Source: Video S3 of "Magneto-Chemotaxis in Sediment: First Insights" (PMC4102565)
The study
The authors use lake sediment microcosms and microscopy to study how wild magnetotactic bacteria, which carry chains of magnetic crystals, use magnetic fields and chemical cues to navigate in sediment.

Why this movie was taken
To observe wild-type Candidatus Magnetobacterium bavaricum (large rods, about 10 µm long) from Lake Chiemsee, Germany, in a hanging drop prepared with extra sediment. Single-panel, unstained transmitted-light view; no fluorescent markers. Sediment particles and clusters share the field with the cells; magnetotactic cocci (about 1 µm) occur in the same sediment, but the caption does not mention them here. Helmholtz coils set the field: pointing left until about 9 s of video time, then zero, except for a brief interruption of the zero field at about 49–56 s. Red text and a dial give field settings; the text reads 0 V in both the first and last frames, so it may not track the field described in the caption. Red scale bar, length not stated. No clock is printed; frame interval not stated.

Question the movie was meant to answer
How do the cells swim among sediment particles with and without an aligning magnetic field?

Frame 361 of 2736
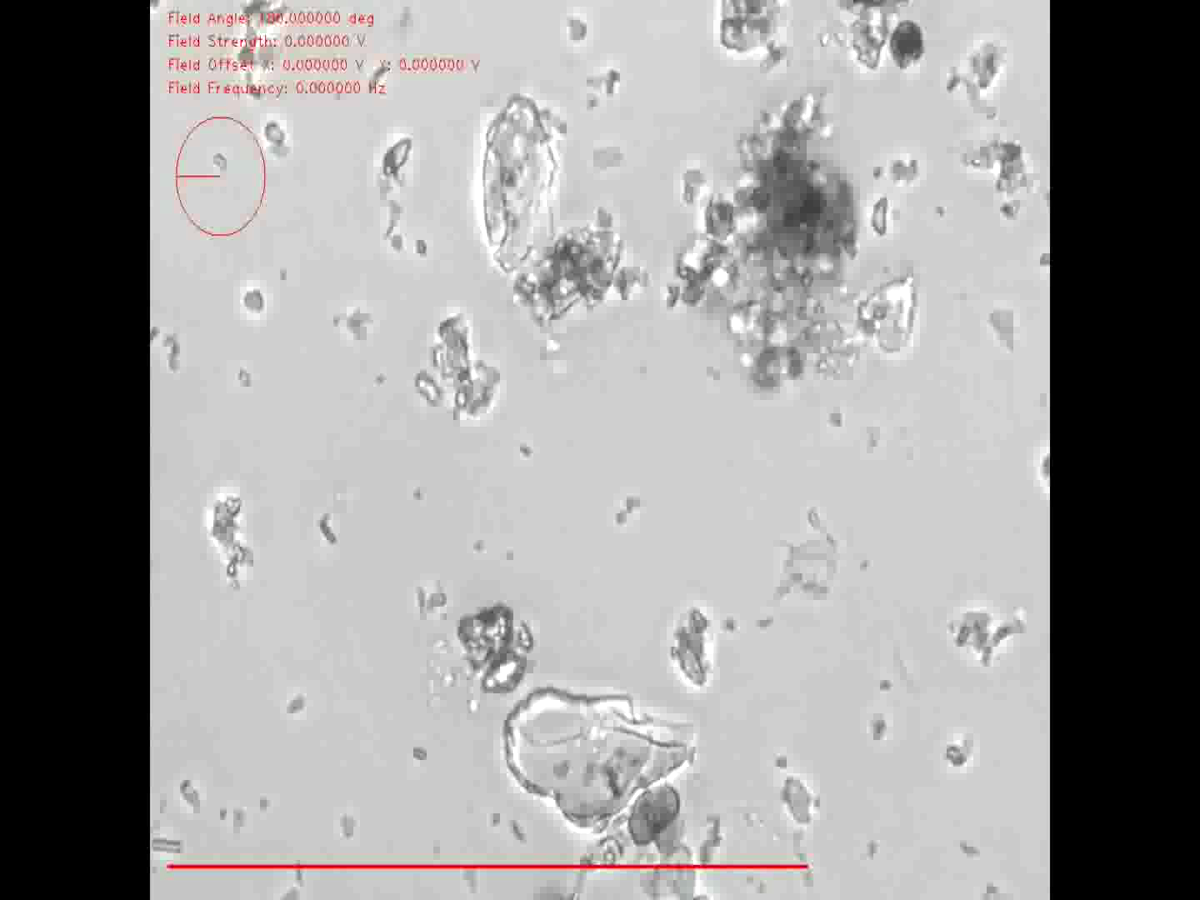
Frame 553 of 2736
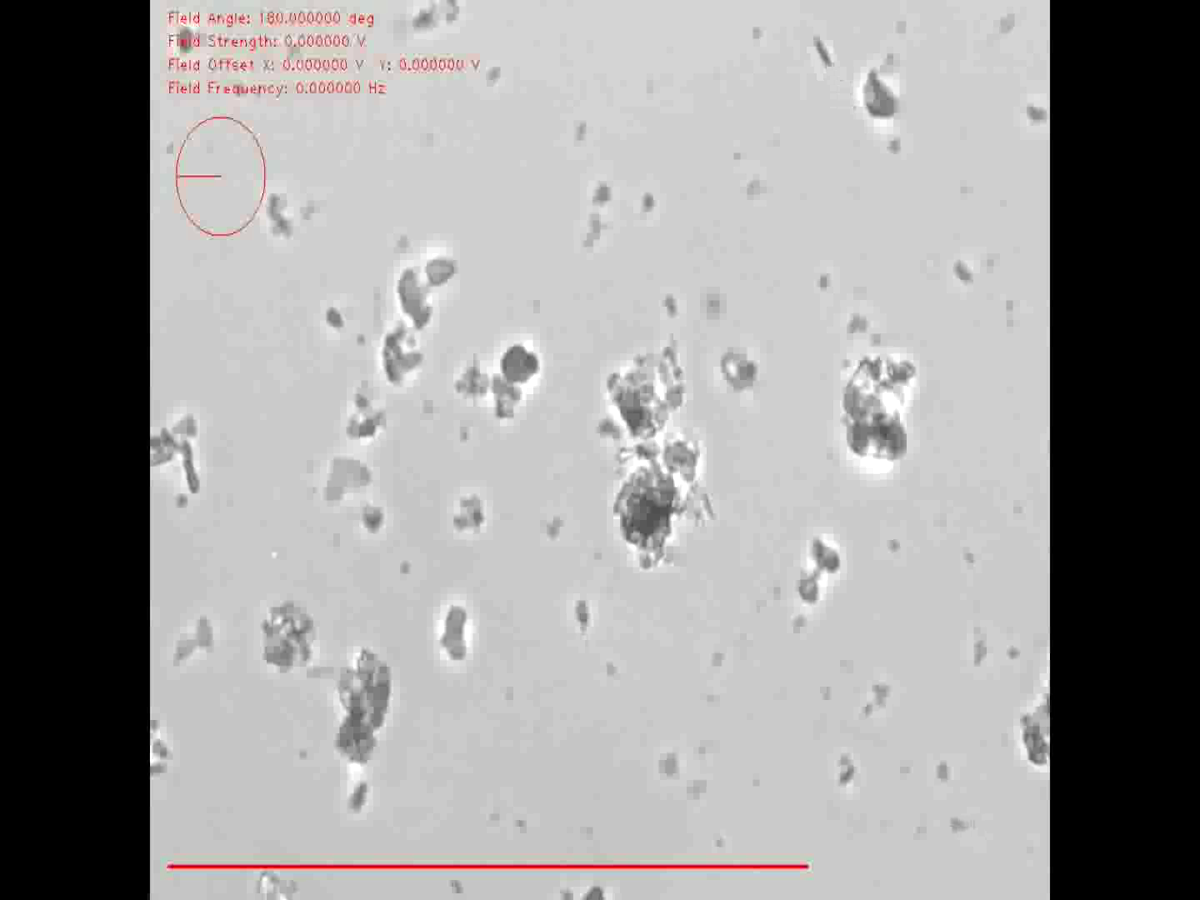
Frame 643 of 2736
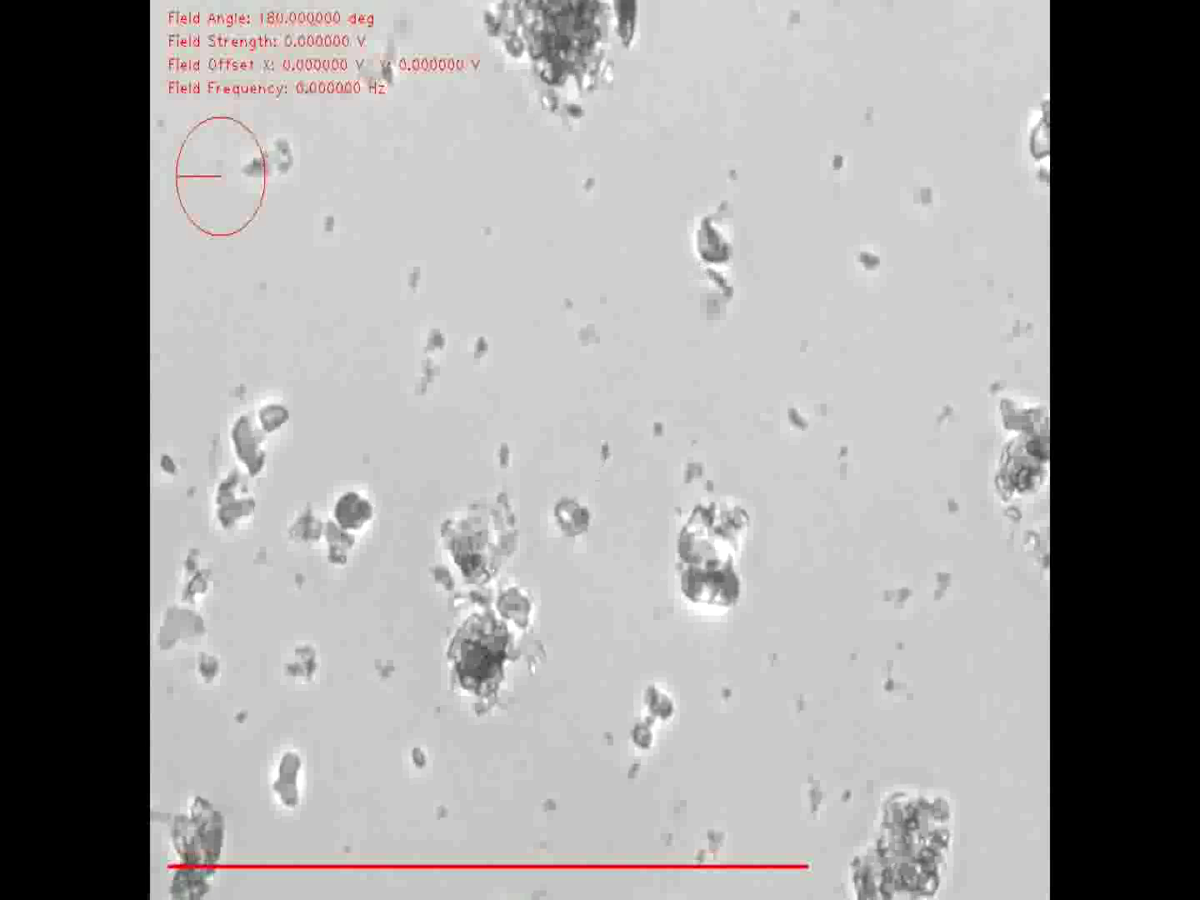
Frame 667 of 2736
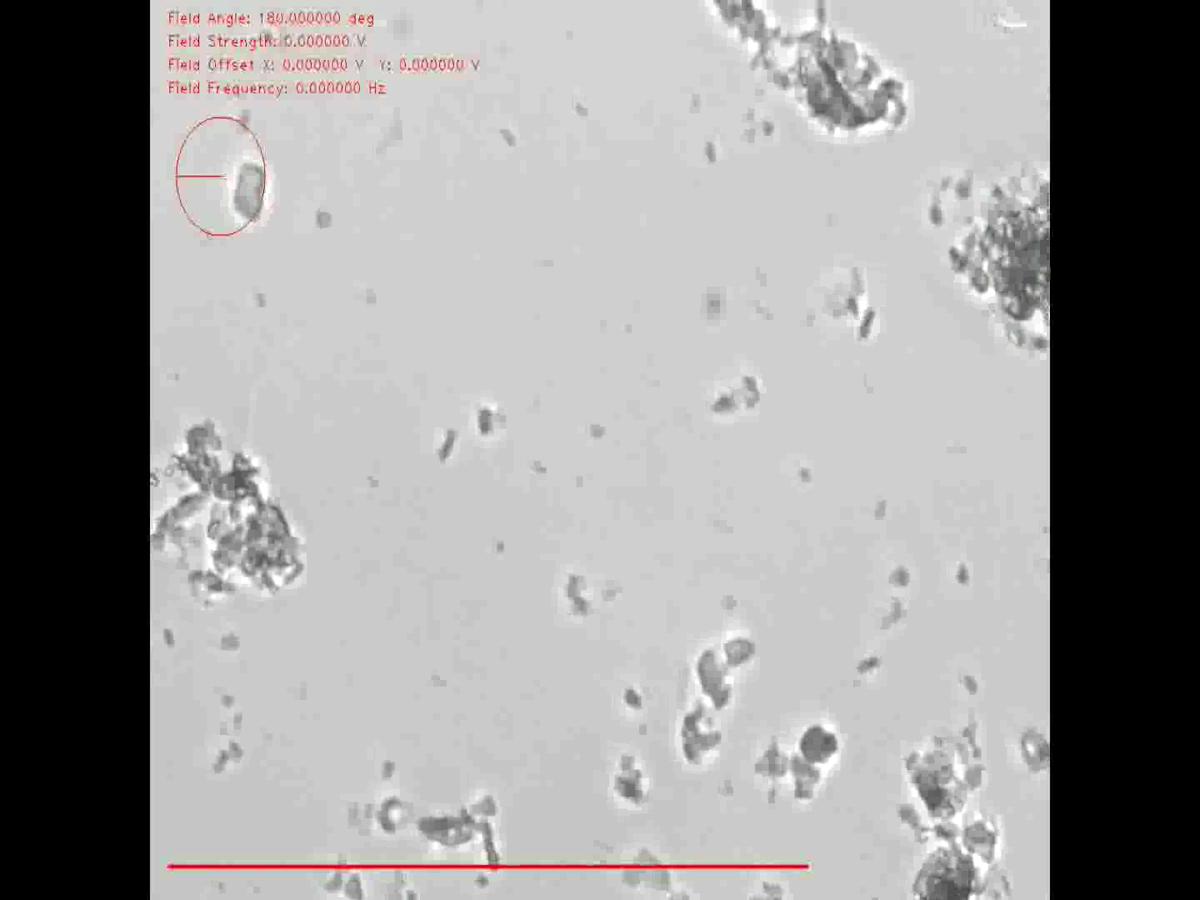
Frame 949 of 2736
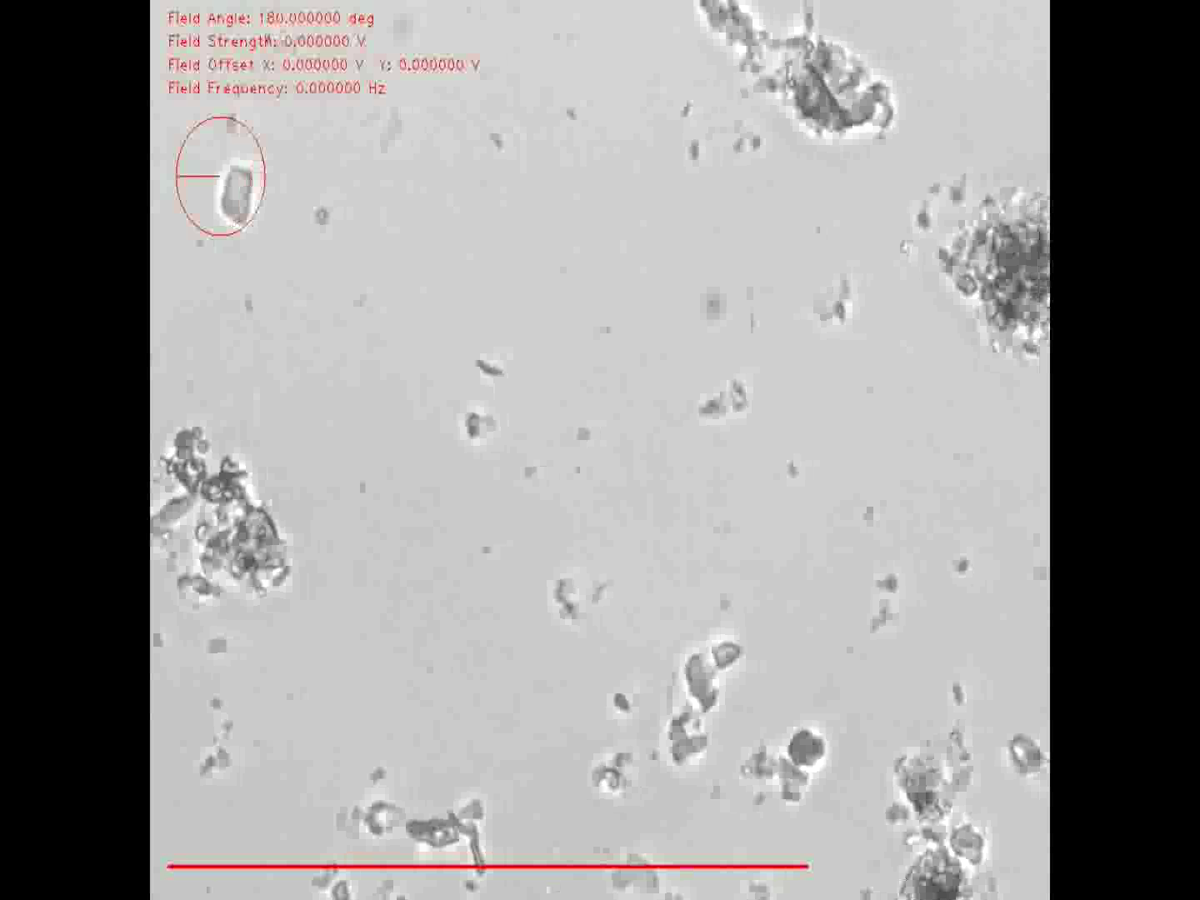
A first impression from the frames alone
Cells lose alignment faster than passive rotation should allow, suggesting active turning once magnetic torque is gone. In the frames, a rod beside the large elongate particle swings from parallel to steep in about half a second near frame 230. Near frame 2590 many tracks curve away within about a second (assuming 25 frames per second). Established physics says thermal rotation of a rod falls steeply with length. For a body about 10 µm long in water it should give only a few degrees of turn per second, and somewhat more for bodies half that length. Turns this large and fast therefore probably need active torque from flagellar reorientation, reversal, a neighbouring surface, or a brief field transient. The resulting headings are mixed, which argues against a simple switch to another field direction. If so, the field may continuously suppress turns that the cells make anyway.

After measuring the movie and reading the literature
Field-free magnetic bacteria turn sharply, as authors reported
In this movie 10 of 28 tracks of large magnetic bacteria without a field contain a turn of more than 40 degrees in a fifth of a second, too fast for passive drift, but most swimmers followed through the clearest loss of alignment kept their heading for the next second, and the authors already describe such turns.

The claim is that Magnetobacterium bavaricum loses its heading faster than a 10 µm rod could drift passively once the field goes, so the cell must be turning itself.

The evidence against comes first. Dead cells, a field log and visible flagella are all missing, so the cause cannot be tested. Following the same cells across the clearest loss of alignment, near frame 2590, 4 of 6 swimmers kept their heading within 20 degrees for the next second. Leftward steps fell from 96% to about 47% and stayed there, and the turn rate rose only from 14 to 19 degrees per second. Most of those swimmers look shorter than the large rods, so a 10 µm argument does not apply. In large rods the median step is no smaller with the field on (13 degrees) than off (10 degrees).

Fast turns by some large rods are nevertheless real. After correcting a 1.5-fold sideways squeeze, turns above 40 degrees per 0.2 s appear in 10 of 28 field-off tracks and 1 of 14 field-on tracks. The contrast is marginal, some cells count twice, and the automatic tracks were not each checked. Most of these turns occur mid-way through zero field, not at a switch.

The best-measured cell, in open water, swings by 46 degrees rms per step against 4 and 6 degrees in its own quiet periods. Brownian estimates are 2.5 to 6 degrees, so passive rotation does not explain it. But its swings begin before the nominal switch, with one earlier at frame 131. The rod named by the first reader turns beside a grain, so contact is a simple alternative.

Common circling was not found; a residual field is only weakly hinted. The other two movies have no zero field; in S2 under constant field 5 of 151 steps exceeded 40 degrees.

The best reading is occasional active reorientation of some large rods, probably flagellar reversal or flick. Suppression of such turns by the field is possible but not shown.

The authors say the same: without an aligning field, reversed flagellar rotation produces sudden reorientation by random angles, citing this video, and the caption lists run-reverse-flick events. Theory already treats field suppression of tumbles (PMC6941824), and non-thermal orientation noise is known in AMB-1 (PMC3861366). Only a rough count and an uncaptioned aligned stretch at frames 2471-2590 are added. The finding is ordinary.

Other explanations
1) Passive rotational diffusion. Excluded for rod b's swings (about 8 times its own quiet level); not excluded for the smaller swimmers after 2590 (estimate 13 deg in 1 s at 5 µm, 26 deg at 3 µm, against 19 deg/s median). About 10% for large rods' fast turns, about 40% as main cause for small ones.
2) Contact or hydrodynamic turning. Likely for the grain rod. Against it as the general cause: 8 of the 10 count entries with fast turns are in open water by distance from large particles, though small debris was not excluded. Uniform surface circling not found (21/21). About 30% as contributor.
3) Residual or transient field. Early headings lean upward (0.63 at frames 250-299, 0.96 at 300-349, but 5 and 2 tracks; 0.42 near 2615-2629). No common heading in other zero-field stretches. Cannot explain alternating swings of one rod. About 15%.
4) Measurement error: aspect squeeze corrected; merging with debris or linking errors may inflate the count of fast turns. About 20% that the on/off difference is due to this or chance.

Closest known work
Nearest: PMC4102565 (source, opened): same cells, same movie, same explanation. What is left as new is only a rough count and turn size, and the uncaptioned aligned stretch.
PMC6941824 (opened by passages): model of active turns competing with magnetic alignment; states that excursions from tumbles are increasingly suppressed as the field strengthens. Simulation plus cultured M. gryphiswaldense.
PMC3861366 (opened by passages): AMB-1 orientation noise exceeds thermal (effective temperature about 750 K), citing wider orientation spread in live than dead cells. In-field distributions, not switch-off.
PMC12045620 (opened by passages): cultured cells in simulated sediment; no field-off turns seen in the passages read.
PMC8870540 (opened by passages): M. bavaricum in zero field at population level; tactile reversals at the drop edge.
PMC7010408 (search abstract only): magnetotactic cocci reorient in under 5 ms.

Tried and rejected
Uncorrected body-angle order suggested a vertical preference; rejected because of the 1.5x squeeze. Median-subtracted body angles were unreliable for a stationary rod; replaced by direct segmentation. Clockwise circling after 2590 looked plausible but counts are 10 clockwise, 7 anticlockwise, and 21/21 overall above 10 deg/s. A common upward residual field is weak. My first draft leaned on step fractions (half still leftward); a same-cell count now shows 4 of 6 keep heading. Field-on frames 1281-1400 gave no usable large-rod tracks in the count.

